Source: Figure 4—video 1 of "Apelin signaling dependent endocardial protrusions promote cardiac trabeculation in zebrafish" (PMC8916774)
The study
The authors image living zebrafish embryos and larvae to study how the inner lining of the heart (endocardium) and its muscle layer (myocardium) interact while the muscle ridges called trabeculae form. They test the role of signalling by the peptide Apelin, using mutants that include apln, the gene encoding Apelin.

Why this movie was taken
It belongs to the checks of general heart function and blood circulation in the apln experiments. This embryo is apln+/+ (wild type for the gene), at 48 hours post-fertilization, and serves as the reference for a matching movie of an apln-/- embryo. It is a single panel showing an embryo lengthwise in transmitted light; no fluorescent marker is mentioned or apparent. The frames seen carry no clock, label or scale bar, and the caption gives no frame interval, playback speed or scale.

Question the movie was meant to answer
What does blood circulation look like in an apln+/+ embryo at this stage, for comparison with an embryo lacking apln?

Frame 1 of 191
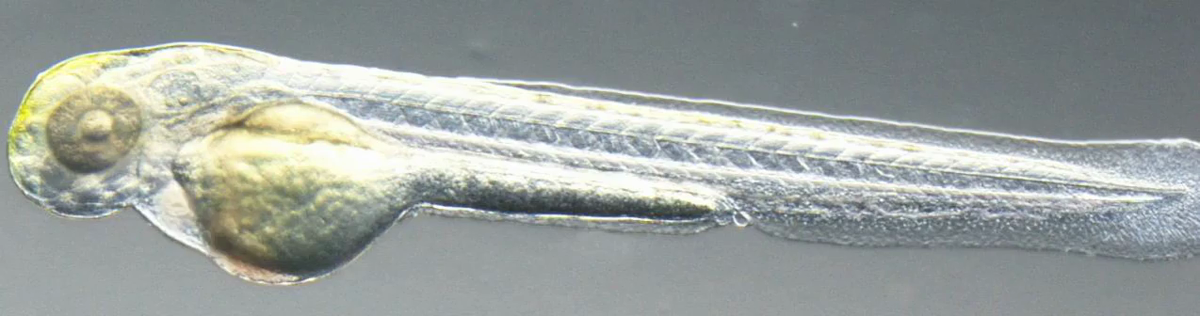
This apln+/+ embryo runs a single-loop circulation, driven by a two-chambered heart lying between the head and the yolk. In zebrafish at 48 hpf, the atrium fills from the veins and passes blood to the ventricle, which ejects it through the aortic arches to the head and into the dorsal aorta beneath the notochord. Blood turns back in the tail, and much of it returns over the yolk through the common cardinal veins. Oxygen still arrives largely by diffusion through the skin, so embryos can survive for days with poor flow. Trabeculae normally form slightly later, so this movie asks whether the pump and vessels work beforehand, giving a baseline for embryos lacking the peptide Apelin.

The embryo looks healthy: its trunk is straight, with chevron-shaped muscle segments, and the yolk and its extension are intact. The pericardial space is narrow, with no evident oedema, which argues against fluid backing up behind a failing heart. A haemoglobin-like tint along the front and underside of the yolk suggests red cells in the returning venous blood. Sparse melanin, probably from pigment-blocking treatment, leaves the tissues transparent. One still frame cannot show heartbeat or flow; moving blood cells in later frames must establish both.

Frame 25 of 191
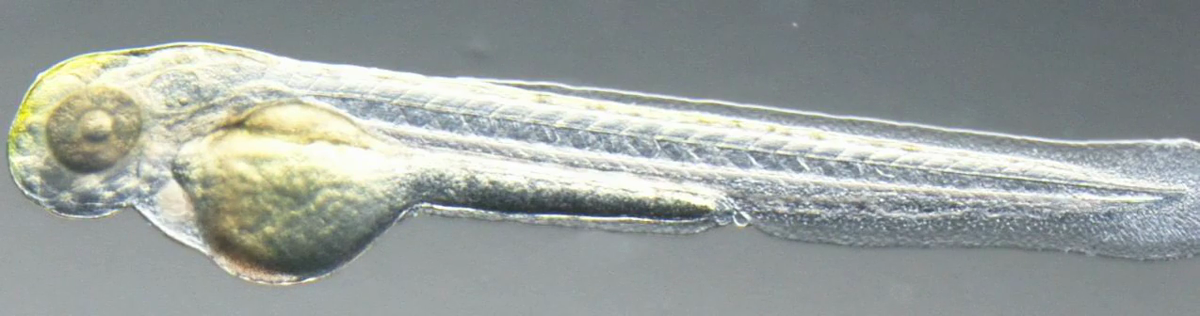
The heart is beating and red cells are flowing through the main vessels of an otherwise still embryo. Against the front of the yolk, the heart's curved contours fade into a smooth, pale area midway, then reappear, while eye and trunk hold still. Its head-side part takes on a stronger haemoglobin tint as the part beside the yolk pales, and the reverse follows. Two chambers filling in turn would do this. Known physiology explains the order: an electrical wave from the venous inlet crosses the atrium, slows at the atrioventricular canal, then triggers the ventricle. Each picture is held for about six frames, so a steady look within that time is not a pause, and the true rate cannot be read.

Below the notochord and along the tail, the grain inside the vessels changes several times more than in trunk muscle or the vessel-free fin fold. Blood in the common cardinal vein under the yolk is also rearranged from picture to picture. Moving red cells explain both, so the pump is already driving a circulation. The pericardium stays narrow.

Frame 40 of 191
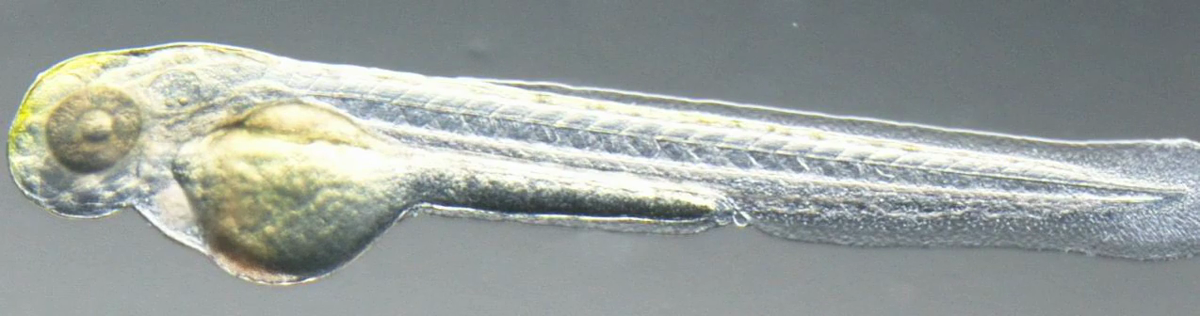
The tail carries flowing blood, completing the loop between heart and yolk. Just below the ventral muscle, the caudal artery and the channels of the caudal vein plexus change grain about six times more than the vessel-free fin fold, while somite boundaries, notochord edge and fin margin hold their positions. Along the ventral channel of the caudal vein just behind the vent, bright and dark patches have shifted toward the head since the movie began, typically by about a third of a body segment per new picture. That is the direction of venous return. In zebrafish, arterial blood runs tailward in pulses, then passes through the plexus, where branching channels spread and damp each beat.

The heart keeps changing contour and tint, consistent with continued beating. The trunk makes no muscle twitch, probably because the embryo is anaesthetised. The pericardium stays narrow and blood does not visibly pool, so the pump shows no sign of falling behind.

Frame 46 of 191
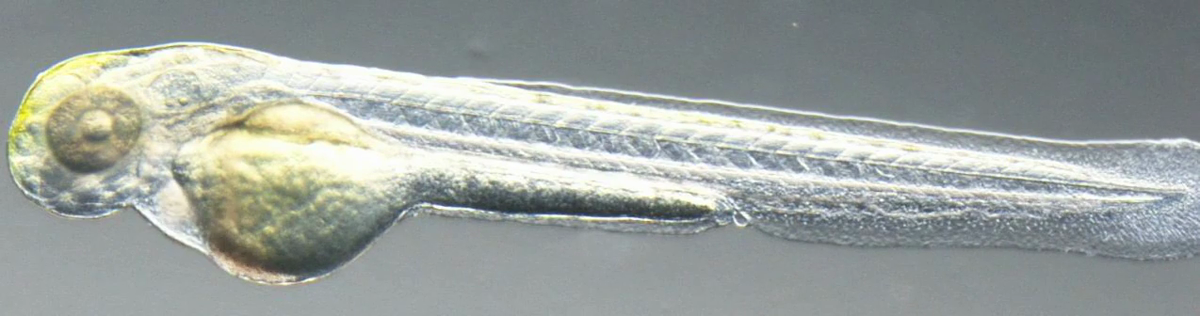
The caudal vein carries a clear run of red cells toward the head. In its ventral channel behind the vent, the pattern of bright and dark patches moves headward by about a quarter of a body segment and keeps enough of its form to be recognised in the next picture. Resident cells or overlying skin would stay in place, so this is blood in transit. The aorta and cardinal vein under the notochord also change much more than the muscle above them.

The heart passes to another part of its beat: its contours shift and the haemoglobin tint of its head-side part fades, whereas the eye and yolk outline stay put. A chamber losing red cells as it contracts would do this, although a chamber sliding out of line could too. The pericardium remains narrow and no blood visibly pools, so forward flow and venous return appear balanced.

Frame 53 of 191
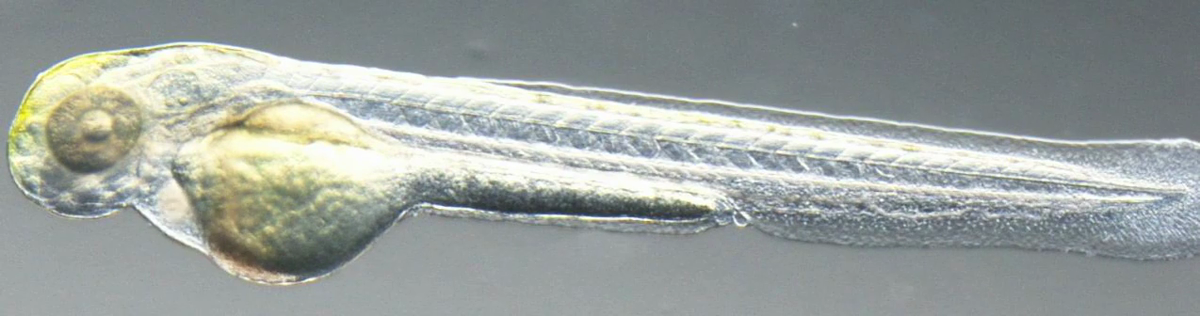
Blood continues to circulate as the heart moves to another point in its beat. The tissue between the head and the front of the yolk looks smoother, and the uppermost part of the heart gains haemoglobin tint, as it would if red cells entered it, while the eye and yolk edge hold still. Which chamber this is cannot be told from the outline alone.

In the tail, the vessel channels change about five times more than the fin fold, and the pattern in the ventral caudal vein appears to shift headward again. The strands and islands between the channels stay fixed. In zebrafish of this age, the plexus also houses the caudal haematopoietic tissue, where stromal cells and arriving blood stem cells sit among the venous channels. Such resident cells would keep a steady texture while red cells stream past them, which matches the mix of still and moving areas here. The pericardium stays narrow, with no visible pooling.

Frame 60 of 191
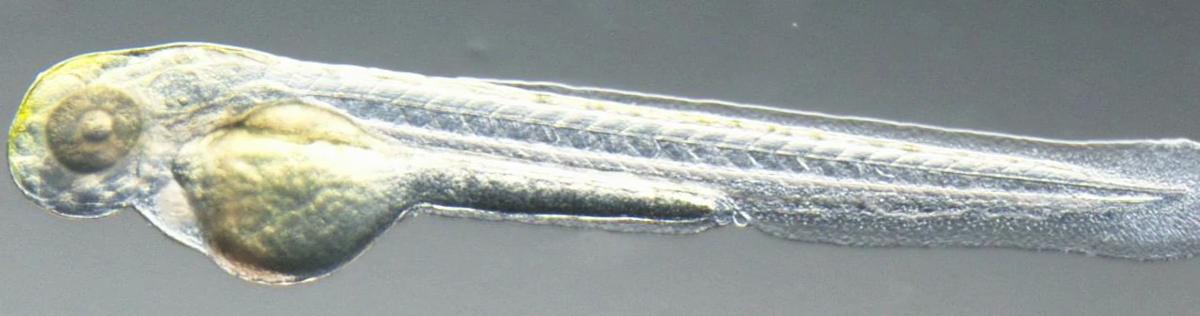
The heart goes through a large change in its beat while blood flows in opposite directions in the trunk's artery and vein. The pale oval against the front of the yolk stays smooth with faint contours, then fine curved lines stand out across it at the end. Its head-side part reddens as the yolk-side part pales, then the tint swaps over. In zebrafish of this age, the heart wall is muscle and endocardium separated by gel-like cardiac jelly, which helps the lining close the lumen as the muscle squeezes. The lines may be these surfaces or a fold of the wall.

Over the frames so far, the pattern in the aorta and caudal artery has shifted tailward on average, while the cardinal vein and ventral caudal vein have shifted headward. This is the expected direction of a closed loop. Aortic cells lose their pattern faster between pictures than caudal vein cells, as faster or more pulsatile flow would cause. The blood under the yolk keeps its extent, with no visible pooling.

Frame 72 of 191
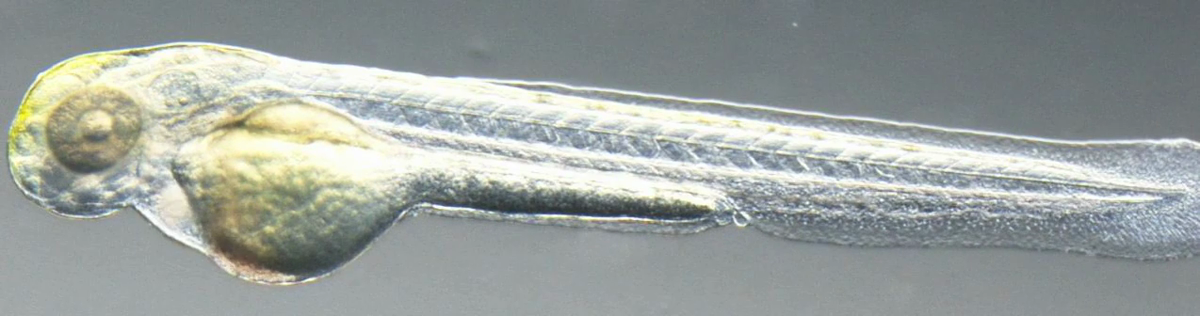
The heart has moved on through its beat. The curved lines that stood out across it give way to a smoother oval against the front of the yolk. By the end its head-side part has gained haemoglobin tint and its yolk-side part has lost it, while the eye and yolk edge stay put. Blood passing from one chamber to the other could do this, with the chamber nearer the venous inlet probably emptying first; overlap of the chambers prevents certainty.

In the tail, red cells keep streaming through the plexus: its channels change about five times more than the fin fold, and the ventral caudal vein again shows a headward shift. The strands around the channels hold their shape. Similar bright speckle continues into the ventral fin fold, which normally has no blood vessels at this age, and this speckle stays still. Some of the fixed speckle over the plexus may therefore be skin, with blood passing underneath.

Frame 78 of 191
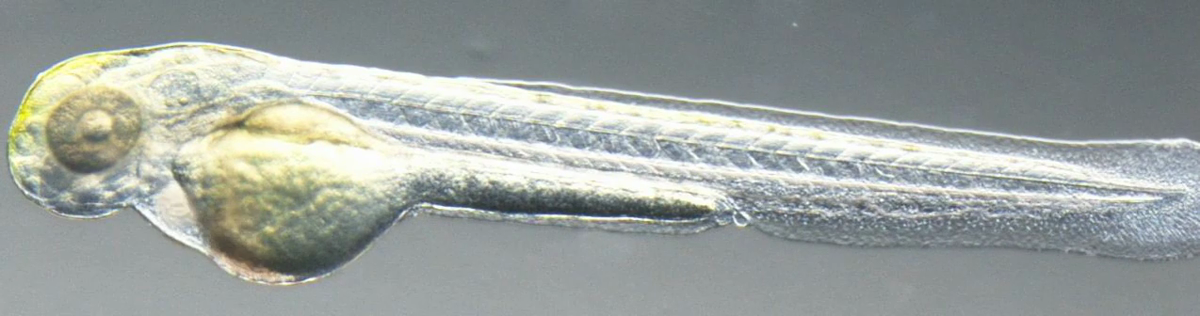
The heart enters another phase of its beat: the pale oval against the front of the yolk sharpens, fine curved lines cross it, and haemoglobin tint returns to the part beside the yolk. That side lies close to the blood under the yolk, so it may be the atrium, which receives this blood at the venous inlet. A chamber refilling with red cells would gain tint in this way, although in side view the two chambers overlap at this age.

The blood layer under the yolk is rearranged without swelling. The near face of the yolk just behind the heart also changes, more than the yolk farther back. Red cells in the broad common cardinal vein crossing the yolk probably contribute, as could the beating heart nudging the yolk. Red cells also continue through the trunk and tail vessels. The pericardium stays narrow, so venous return is not visibly backing up.

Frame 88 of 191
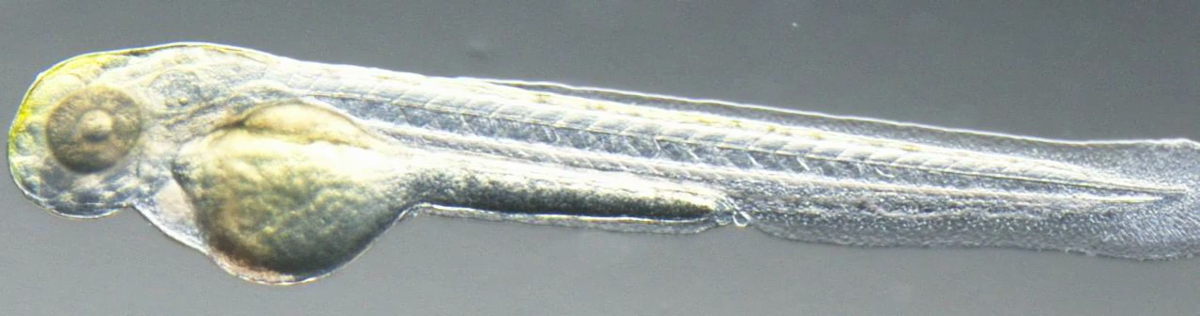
The heart passes to another point in its beat. The curved lines across the pale oval in front of the yolk soften and the head-side part loses some haemoglobin tint, while the part beside the yolk stays red and the eye holds still. A filled yolk-side chamber and an emptier head-side chamber would look like this.

The returning blood is rearranged along the lower front of the yolk, near the venous inlet, with no overall increase in tint or width. Red cells are therefore moving through the layer rather than building up in it. At this age in zebrafish, these are primitive red cells, made in the embryo's first wave of blood formation, and their haemoglobin gives the tint.

In the tail, the vessel channels change about five times more than the fin fold, and the ventral caudal vein appears to carry its pattern headward once more. The pericardium stays narrow, with no sign of venous backup.

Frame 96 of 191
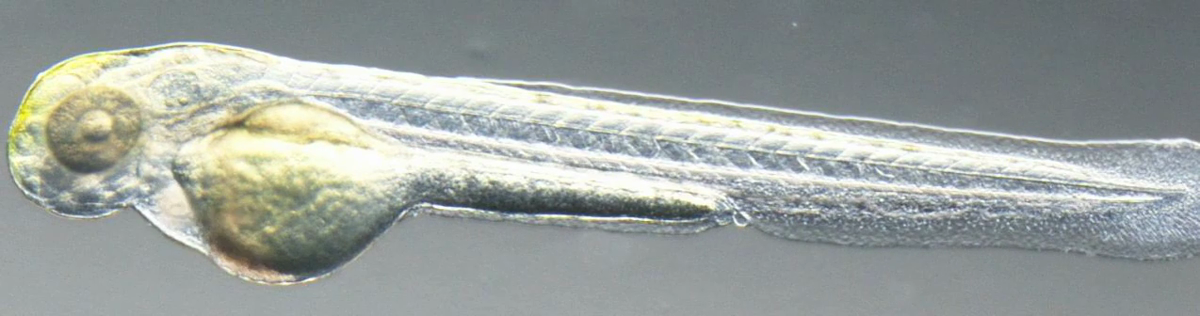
The heart shows a strong exchange of tint between its parts. The yolk-side part loses its haemoglobin tint as the head-side part reddens, then partly recovers, and a small curved contour stands out near the yolk, while the eye and yolk edge hold still. Blood moving from atrium to ventricle would do this, but a wall sliding over the dark yolk edge could add to it. In zebrafish at 48 hpf, the canal between the chambers has no mature valve leaflets; thickening endocardial cells and cardiac jelly help close it when the muscle squeezes, limiting backflow. The contour may be this narrowing or a chamber wall seen end-on.

Downstream, red cells keep moving: the ventral caudal vein carries its pattern clearly headward, by about two-fifths of a body segment per new picture, and the other trunk and tail vessels keep changing. The layer under the yolk does not widen and the pericardium stays narrow, so venous return keeps pace with the pump.

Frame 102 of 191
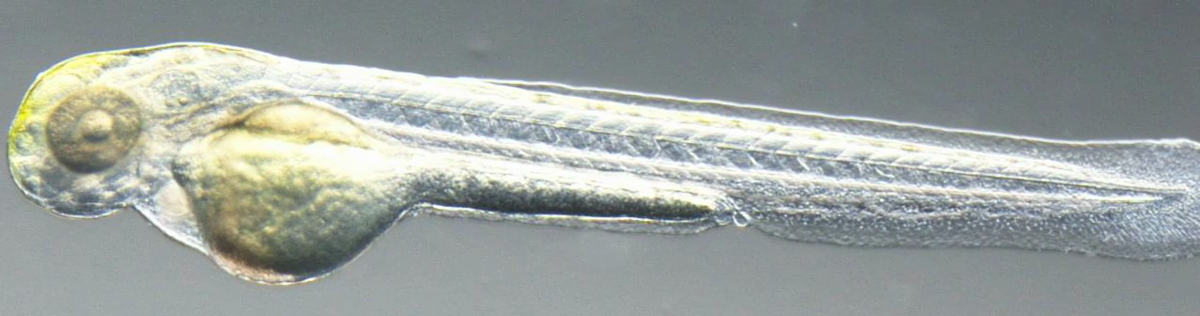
The heart moves to the opposite side of its cycle: the head-side part of the oval pales as the yolk-side part reddens, and the small curved contour gives way to a smoother patch against the front of the yolk, while the eye stays put. This is the reverse of the exchange seen just before, as expected if one chamber empties while the other refills.

In the tail, the strands and dark islands of the caudal vein plexus keep their layout while the channels between them change about five times more than the fin fold. The steady layout and changing contents fit known biology: in zebrafish, this network forms by sprouting and is then divided by tissue pillars under the influence of flow (PMC6026200), over hours, whereas red cells cross it in seconds. The direction of flow cannot be read from this single step. The pericardium stays narrow.

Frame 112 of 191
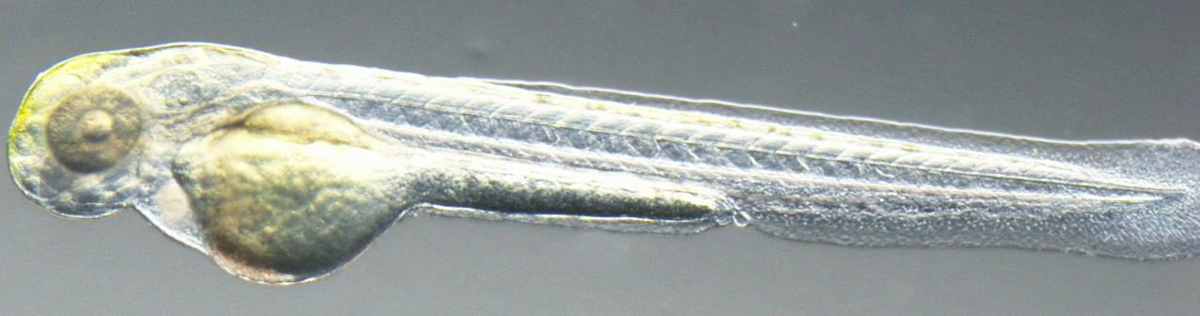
The heart moves through the exchange between its two parts again. The long curved contour inside the oval becomes a short arch near its middle, the yolk-side part loses haemoglobin tint and the head-side part gains it, while the yolk edge and eye hold still. A head-side chamber filling as the yolk-side chamber empties would look like this. In a relaxing chamber, incoming red cells deepen the tint and the stretched wall loses its folds. The heart as a whole does not become redder, so blood appears to change place rather than accumulate.

Red cells continue through the trunk and tail: the channels of the caudal vein plexus change about five times more than the fin fold. The returning blood beneath the yolk is rearranged without widening, and the pericardium stays narrow, so blood is not visibly backing up.

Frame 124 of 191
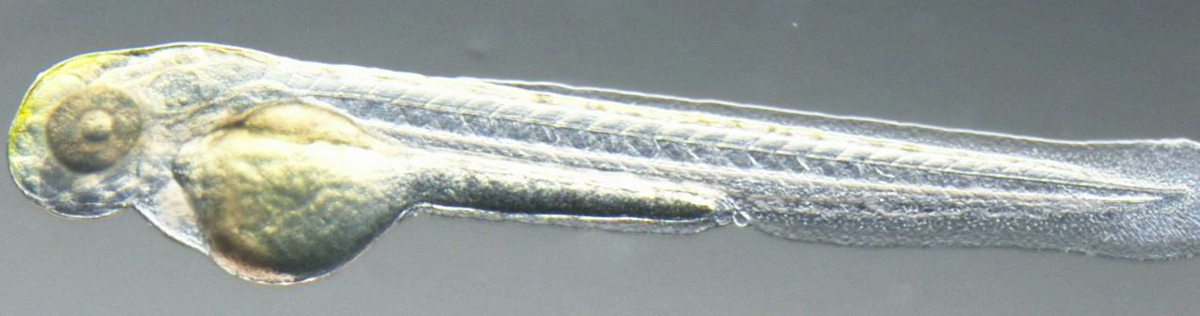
The heart swings through the other half of its exchange. The head-side part of the oval holds its tint, then pales; the yolk-side part, pale at first, ends clearly redder, and faint lines cross the oval while the eye and yolk edge hold still. A head-side chamber emptying as the yolk-side chamber refills from the veins would do this, although overlap of the chambers remains possible.

In the tail just behind the vent, brownish patches lie in rows along the body axis below the ventral muscle, where the caudal artery and vein run. Haemoglobin probably gives this tint. The rows keep their places because they mark the vessels, while the grain in these vessels changes about six times more than the fin fold and the pattern in the ventral channel shifts headward. A dense stream looks steady in outline because cells that leave are replaced by others. The pericardium stays narrow, with no visible pooling.

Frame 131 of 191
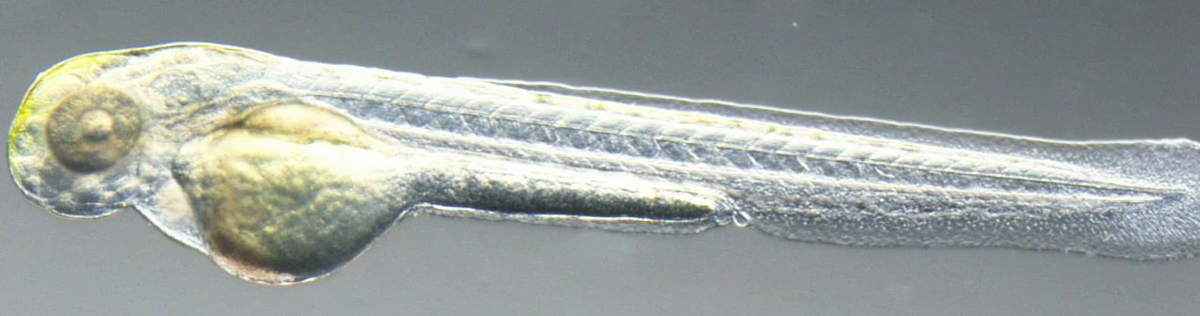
The heart holds blood throughout while passing to its next position. The yolk-side part loses haemoglobin tint, the uppermost part gains it, and the fine lines across the oval become a short, nearly horizontal line near its middle, while the eye and yolk edge hold still. Blood redistributing between chambers, or a wall folding, would do this. Some tint remains in every picture, as expected even in a beating heart: each chamber keeps some blood after contraction, and the two fill alternately, so where they overlap one can hold red cells while the other empties. How much is ejected cannot be measured from this.

The blood beneath the yolk is rearranged without widening. The tail vessels keep changing about five times more than the fin fold, with the ventral caudal vein probably carrying its pattern headward again. The pericardium stays narrow, so venous return is not visibly backing up.

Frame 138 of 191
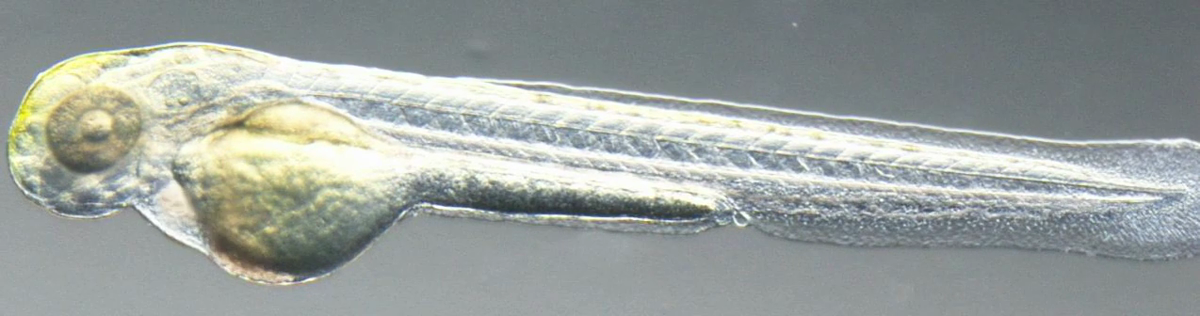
Red cells redistribute within the caudal vein plexus, in the band between the ventral muscle and the fin fold. Parts of its channels lighten or darken from one new picture to the next, about six times more than the fin fold changes, while the somite boundaries above and the islands between channels keep their pattern. Red cells passing through would do this, since they scatter light and carry haemoglobin. The local changes follow no single path: the plexus splits the stream among branching channels, so neighbouring channels need not change together. The direction cannot be read over these two steps, because the patches change too much between pictures to be matched.

The heart goes through another exchange, its head-side part reddening and then paling as the yolk-side part gains tint. The blood under the yolk does not widen and the pericardium stays narrow, so venous return is still not visibly backing up.

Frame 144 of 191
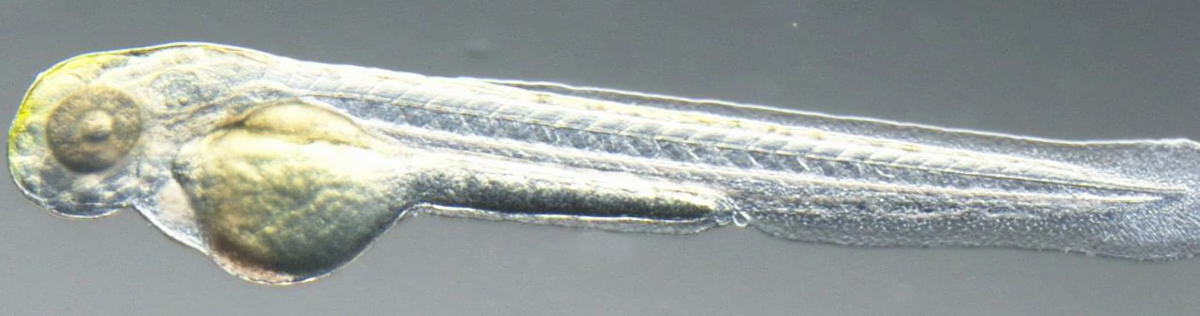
Red cells pass clearly headward in the caudal vein: the pattern in its ventral channel behind the vent shifts by about half a body segment in one new picture. The brownish rows below the ventral muscle keep their places, as vessel outlines should, while their contents change about five times more than the fin fold.

Blood also reaches the narrow intersegmental vessels that climb along the somite boundaries. In the tail, about four of nine of these vessels change more than the tissue between them in this step, and the others do not. In zebrafish, arterial intersegmental vessels carry blood from the aorta to the back, and venous ones return it to the cardinal vein (PMC8539546). They are so narrow that red cells pass in single file, which would explain why only some change at a given moment. Individual cells and their direction are not resolved here.

The heart changes only modestly. The pericardium stays narrow and the blood under the yolk does not widen.

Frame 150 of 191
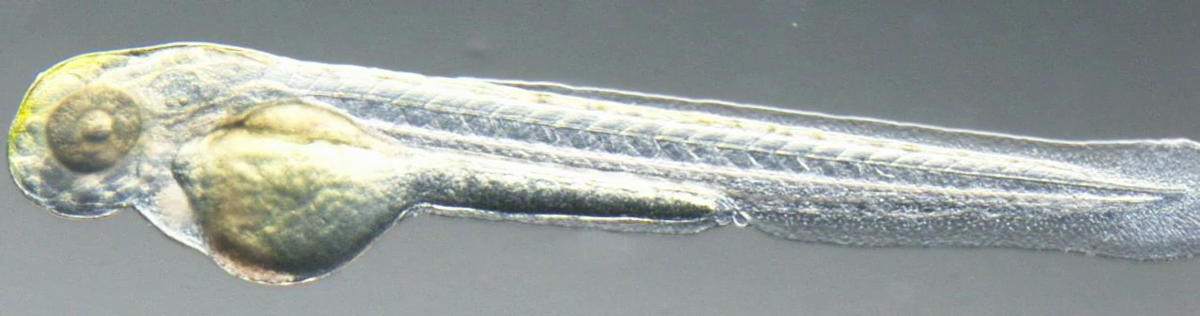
The heart reaches another point in its beat as the veins keep delivering blood. The head-side part of the oval gains haemoglobin tint and becomes smoother while the part beside the yolk pales, and the eye and yolk edge hold still. A head-side chamber receiving red cells would look like this, although one chamber sliding over the other could contribute.

The ventral caudal vein carries its pattern clearly headward again, by nearly half a body segment. Just behind the vent, the brownish rows remain in place while their contents change about six times more than the fin fold. In zebrafish, blood returning from the tail passes here from the caudal vein into the posterior cardinal vein, beside the aorta carrying blood the other way. Opposing streams so close together can blur into a steady tint to the eye. The pericardium stays narrow and the blood under the yolk does not widen.

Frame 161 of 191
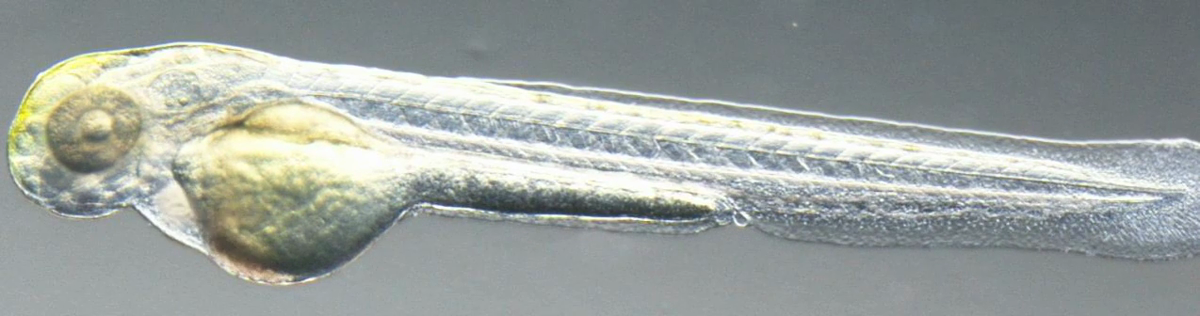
The heart passes from a filled head-side part to a filled yolk-side part, with blood inside it throughout. As a new picture appears, the oval's upper margin sharpens and a short curved line forms within it; the head-side part loses haemoglobin tint and the part beside the yolk gains it, while the eye and yolk edge hold still. A wall folding as one chamber narrows and the other fills could do this. In zebrafish, the heart tube is looping by this age, bringing the ventricle partly beside the atrium, so both can share one outline in side view.

The ventral caudal vein continues to carry its pattern headward, by about a third of a body segment, and blood keeps its tint under the front of the yolk without widening. Flow out to the tail and back to the yolk therefore persists through this part of the beat. The pericardium stays narrow, so venous return is not visibly backing up.

